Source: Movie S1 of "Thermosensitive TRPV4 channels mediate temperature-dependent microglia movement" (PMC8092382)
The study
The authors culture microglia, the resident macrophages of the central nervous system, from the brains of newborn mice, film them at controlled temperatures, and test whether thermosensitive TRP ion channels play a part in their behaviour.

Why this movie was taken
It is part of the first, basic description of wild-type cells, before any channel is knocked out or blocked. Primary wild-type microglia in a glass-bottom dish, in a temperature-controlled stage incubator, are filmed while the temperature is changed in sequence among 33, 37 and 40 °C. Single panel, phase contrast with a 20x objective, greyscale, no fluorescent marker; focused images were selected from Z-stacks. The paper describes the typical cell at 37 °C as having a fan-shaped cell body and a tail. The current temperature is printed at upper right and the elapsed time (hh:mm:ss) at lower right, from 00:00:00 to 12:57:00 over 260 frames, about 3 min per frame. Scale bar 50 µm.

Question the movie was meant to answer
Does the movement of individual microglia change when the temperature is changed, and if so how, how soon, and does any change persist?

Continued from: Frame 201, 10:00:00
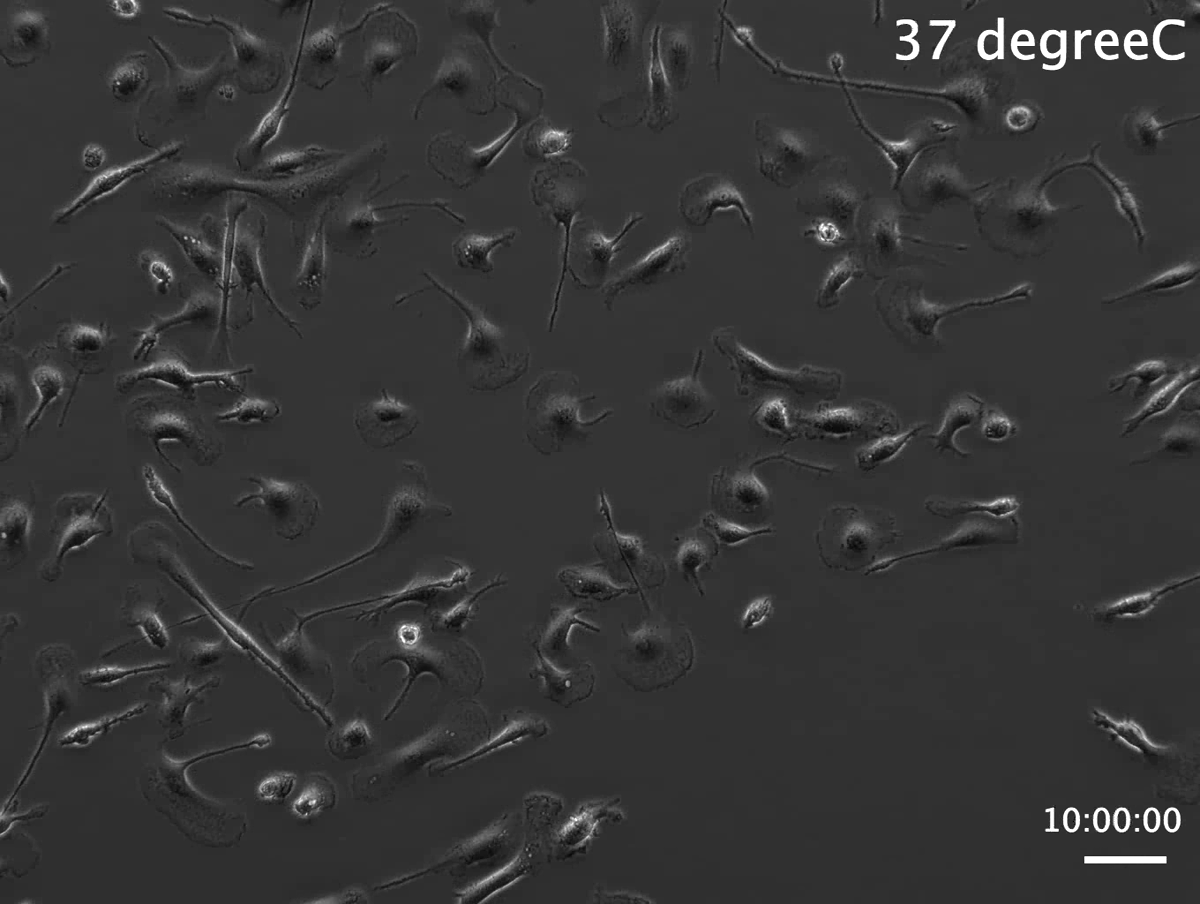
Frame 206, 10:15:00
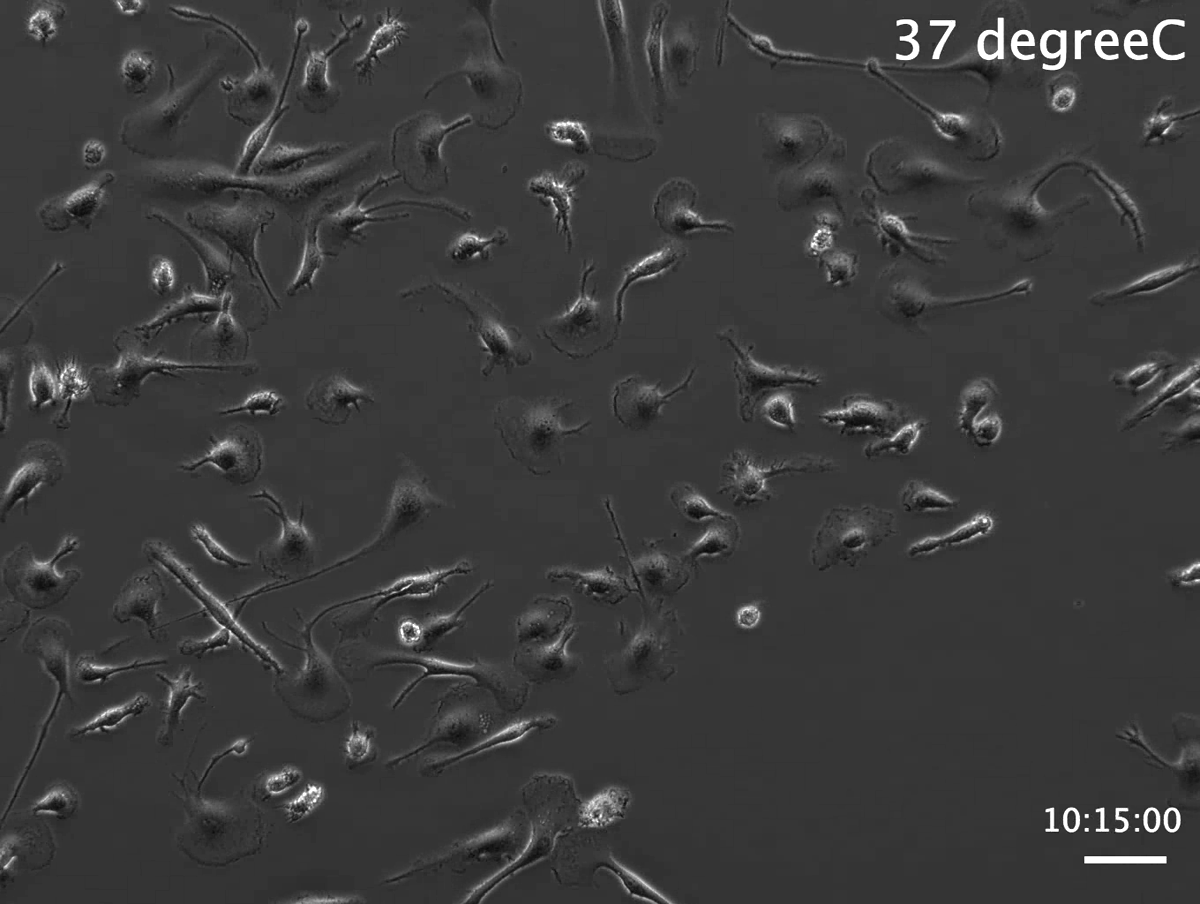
Fifteen minutes into the return to 37 °C, the microglia have slowed and contraction wins in a scattered subset of them, while many others keep broad lamellae. Average displacement falls from about 1.5 to 1.0–1.1 µm/min by 10:06, and thick, bright bodies become more common, though less so than at 33 °C. The long rod-like cell at lower left loses its end lamella and shortens from roughly 170 to 110 µm, mostly by 10:09 and chiefly from its lower end; the slender cell above it roughly halves in length. The tailed cell at centre right becomes a phase-bright rod, and several cells elsewhere turn spiky. Probably myosin tension continues while protrusion weakens, more mildly after a drop ending at 37 °C, but fan turnover could account for some of the single-cell changes.

Retraction can be quickly reversed. A left-hand cell narrows to a spindle by 10:06, then spreads a fan and draws in its rear by 10:15. The lower-right cell, its spiky rear now a branched tail, moves off behind its fan. A small cell in the central gap rounds up by 10:09 and remains single.

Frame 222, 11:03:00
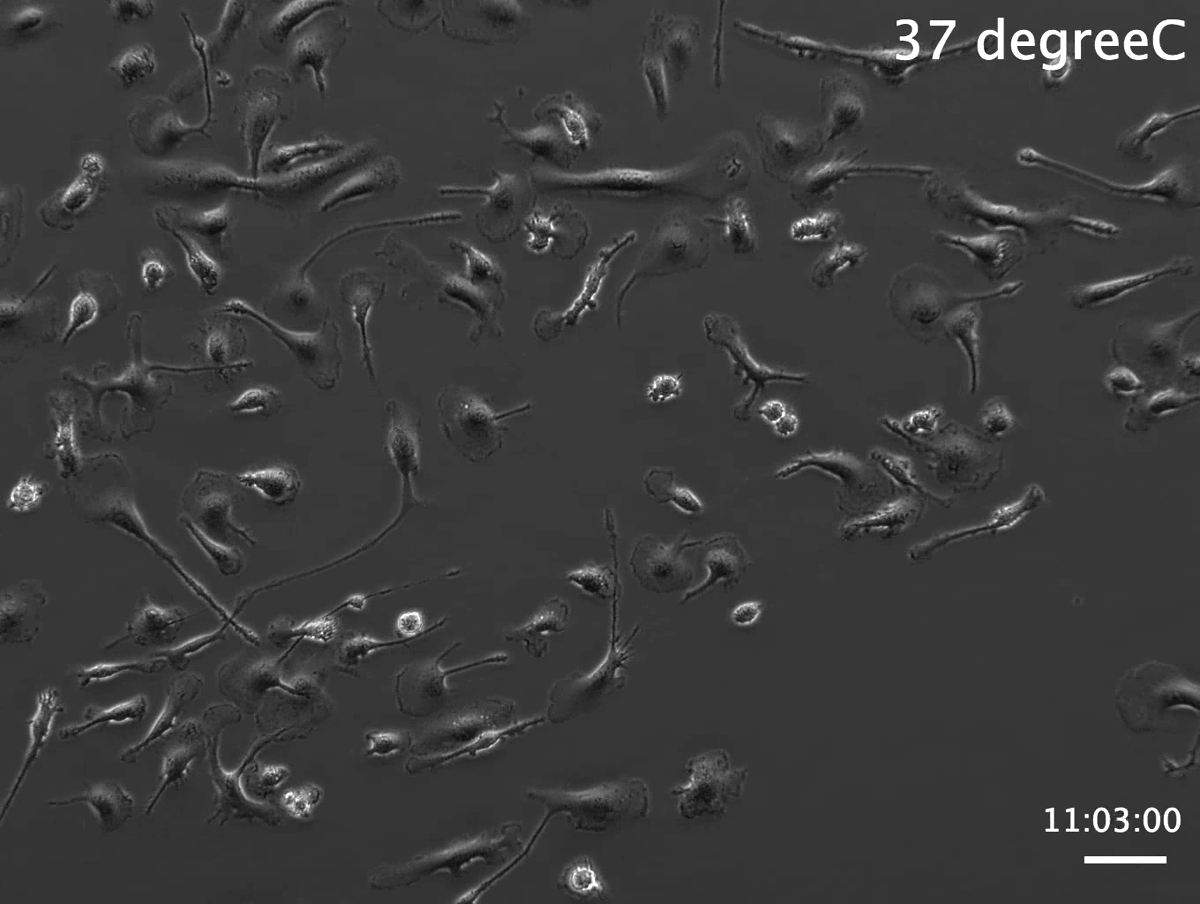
After the return to 37 °C, single microglia rebuild fans, but the population settles slower and more contracted than it was at 40 °C. Average displacement stays near 1.1 µm/min, and thick, bright bodies peak around 10:20 and are still frequent at 11:03, far short of a general collapse. The long rod at lower left spreads a lamella at its upper end by 10:24 and advances that front about 60–70 µm overall, roughly 1.4 µm/min, while its rear follows only about 25 µm. The retracting end has thus become the tail, probably because Rac-driven protrusion re-established itself at the opposite pole. Near the lower edge, a rounded, bright cell flattens and crawls about 65 µm onto bare glass.

Rounding now has more than one fate. A small spread cell right of centre rounds by 10:24 and is a pair by 10:48, so mitosis explains its lost lamella. A far-left fan-bearing cell rounds by 10:30 but stays single and spiky, and a tailed cell near the centre does likewise by 10:48. These may be contracted, detaching or pre-mitotic, so not every collapse reports temperature.

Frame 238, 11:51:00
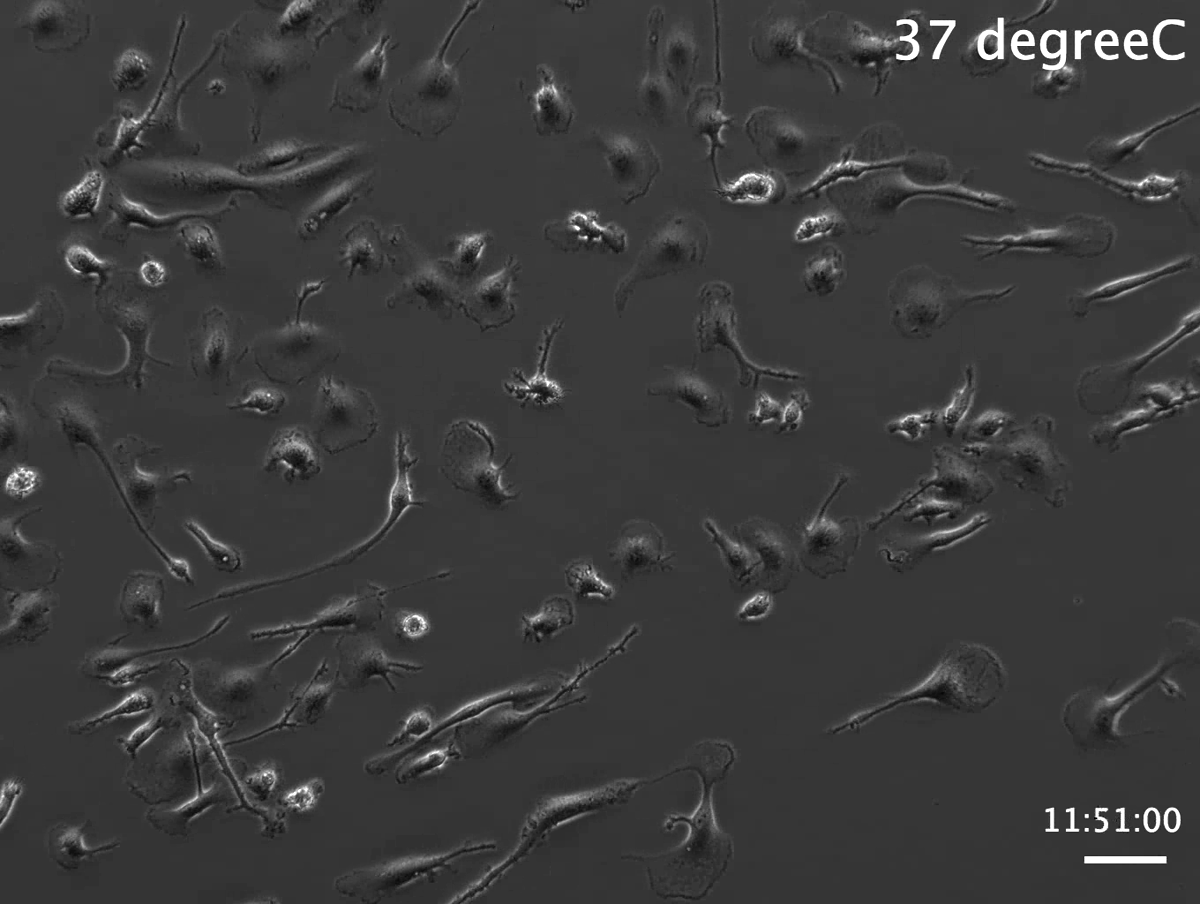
Nearly two hours after the return to 37 °C the microglia as a whole keep moving at about 1.1 µm/min on average, well below their pace at 40 °C, yet one makes the fastest sustained run I have tracked. The cell that spread onto bare glass near the lower edge changes from a broad, spiky form to a fan with a long tail and travels about 170 µm in 48 min, 3.5 µm/min. That beats the cells I followed at 40 °C, so persistence and individual state can outweigh temperature in a single cell even though the population average follows temperature.

Fronts and rears are coupled differently from cell to cell. The long diagonal cell at left advances both ends by about 55 µm, its tail gliding rather than snapping, so adhesions probably assemble and release in balance. The large cell at upper centre instead pulls its rear in, from roughly 135 µm long to 80 by 11:18, and is compact and phase-bright by 11:27.

Rounding is again reversible: the bright cell at the lower edge flattens by 11:12, crawls about 70 µm and stretches between two lamellae. The daughters right of centre remain adjacent but turn spiky, probably starting to attach.

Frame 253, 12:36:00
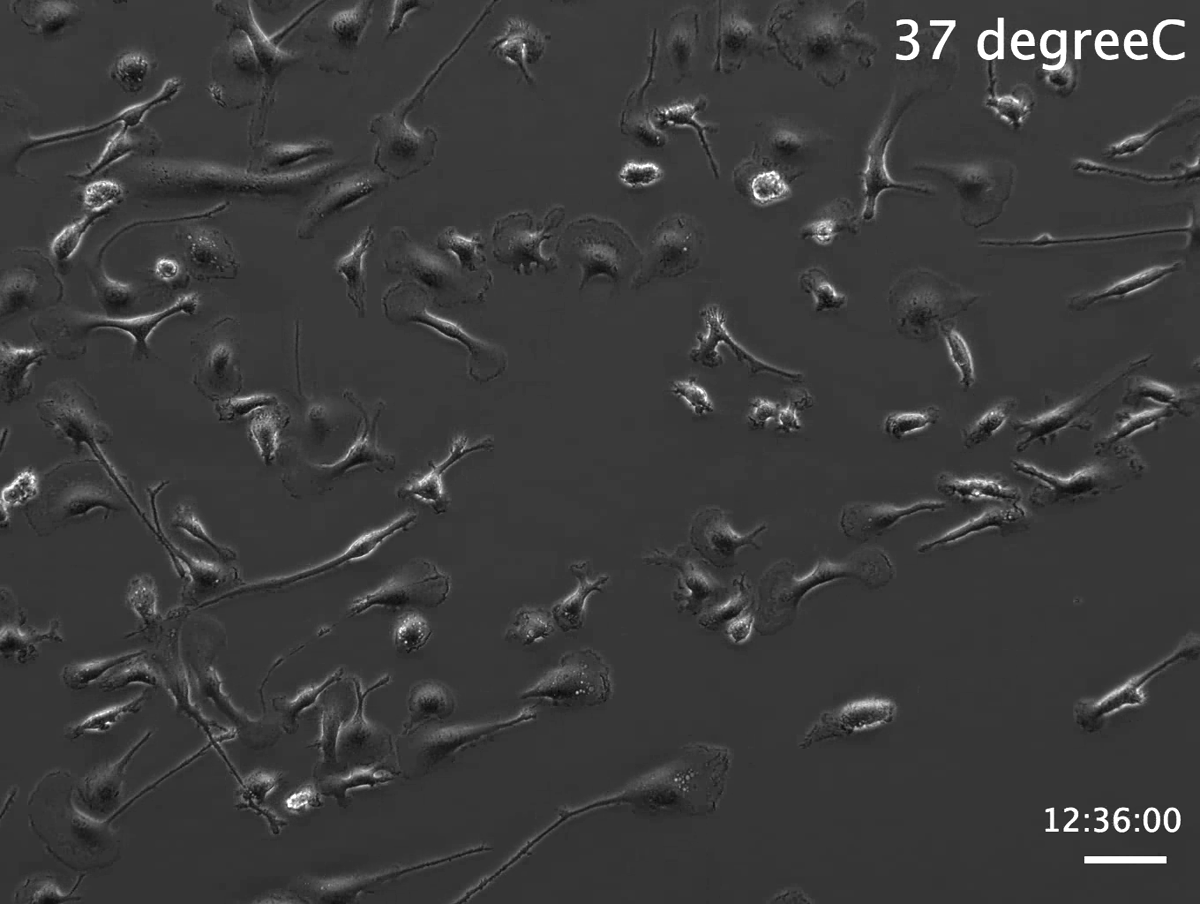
More than two and a half hours after the return to 37 °C, the microglia remain active without any synchronous response, and the fastest runner shows how brief an individual run can be. This cell, on bare glass at lower right, advances its front another 40 µm or so by 12:06, about 2.8 µm/min, over a fixed tail tip, but its fan is narrowing. After 12:12 the front is drawn back some 60 µm in 9 min, and by 12:36 the cell is a short, phase-bright body near its old rear. Probably myosin tension built up between the ends and the front adhesions failed first; active withdrawal of the front is also possible.

The two-ended cell at the lower edge does the opposite: its upper process snaps out of view between 12:06 and 12:12. The long cell beside it rebuilds a fan and advances about 55 µm, and a lower-left fan draws out a long thread.

A cell at upper centre is round by 12:21 and oblong by 12:36, probably dividing.

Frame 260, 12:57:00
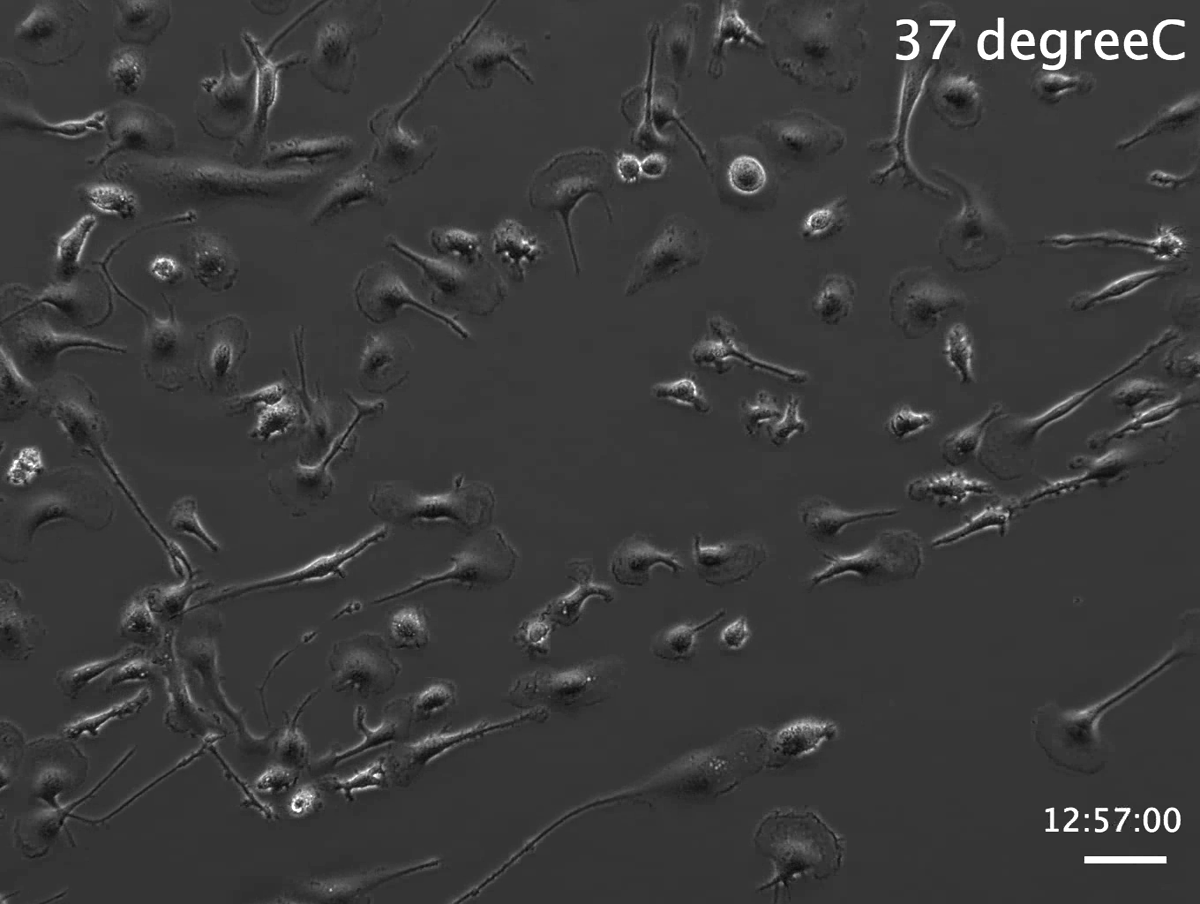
The microglia end the movie spread and crawling, three hours after returning to 37 °C, still individually and without a shared response. At left, a spindle stretches by 12:42, spreads a fan at its lower end by 12:48 and absorbs its tail by 12:57, its body moving about 50 µm, near 2.5 µm/min. The cluster below centre scatters between 12:42 and 12:48, so those contacts were not lasting adhesions.

Tails differ again. A fan near the crowded lower-left group advances about 45 µm while its thread, already beaded at 12:36, stays behind with beads that hardly move and gaps between them, so it is probably breaking because adhesions held while the membrane thinned. The short, bright cell on bare glass, apparently the former runner, retreats another 35 µm until it meets an advancing fan.

The oblong upper-centre cell becomes a pair by 12:42, confirming division; its bright neighbour rounds smoothly but stays single.

Overall, movement followed temperature and stayed changed: average displacement was about 1.3 µm/min at first, 0.75 at 33 °C, 1.2 back at 37, 1.5 at 40, and 1.1 in this last 37 °C period. Cooling also caused retraction, which only partly eased while cold. TRP involvement needs the channel experiments.

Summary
These microglia migrate as single cells: a lamella advances, adhesions hold, and the rear follows by gliding or snapping forward. Actin polymerisation presumably drives the front and myosin tension the rear. At 37 °C (to about 02:00) they moved 1.3 µm/min on average, repeatedly turning, losing fans and rebuilding polarity; a followed cell made 2. Cooling to 33 °C slowed the whole population at once, and many cells withdrew their lamellae between 02:06 and 02:18, becoming narrow and spiky. Individual cells crawled again by 02:36–02:48, but the population stayed slow and only partly re-spread until rewarming near 05:00. Rewarming restored speed by 05:06–05:12 and broad spreading by 05:12–05:21. At 40 °C (about 07:00–09:57) cells moved fastest, without collapse. Return to 37 °C (from 10:00) slowed them again and brought scattered retraction that, across the population, eased little by 12:57. Divisions occurred at all three temperatures. Neighbours behaved differently throughout, so temperature seems to shift the protrusion–contraction balance rather than dictate each cell's behaviour.

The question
Yes. Movement changes with temperature, promptly, and the change lasts while the temperature lasts. Average displacement per 3 min, over all cells in view including stationary ones, was about 1.3 µm/min (37 °C), 0.8 falling to 0.7 (33), 1.2 (37), 1.5 (40) and 1.1 (37). The shift appears within about 3–12 clock minutes of each step: at once on cooling near 02:00, by 05:06–05:12, by 07:10, and by 10:06. No adaptation is seen during three hours at 33 or 40 °C. Hypothermia also reduced microglial migration in chamber and wound assays (PMC3470995). Limits: one dish, one sequence, no constant-temperature control, and probable unrecorded pauses at 02:00 and 10:00, where the field shifts, so exact lags are uncertain. Single cells vary widely; one ran at 3.5 µm/min at 37 °C (11:03–11:51).

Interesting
First, shape and speed part company. At 33 °C, retraction peaks near 02:40 and then partly eases while speed stays low; and the last 37 °C period is slower and more contracted than the first two. Cells may adapt their shape but not their speed, and may remember the 40 °C exposure, although ageing or field change could explain the latter. I am confident of the pattern, less of the cause. Repeated steps in different orders, sham steps, and calcium and Rac reporters would test this.

Second, tails stay anchored while bodies stretch to nearly 200 µm, then either end yields (rear at 03:42–03:51 and 07:15, front at 08:54–09:09). Adhesion strength may decide whether a cell advances or recoils. The behaviour is clear; the mechanism is a guess. Traction-force imaging, labelled adhesions, mild myosin inhibition and laser-cut tails could test it.

Third, one advancing fan left a beaded, probably breaking thread whose beads stayed nearly in place (12:24–12:57). It may deposit membrane fragments like migrasomes, which migrating cells leave behind on retraction fibres (PMC11473597). Confidence is low; membrane labelling and electron microscopy would tell.

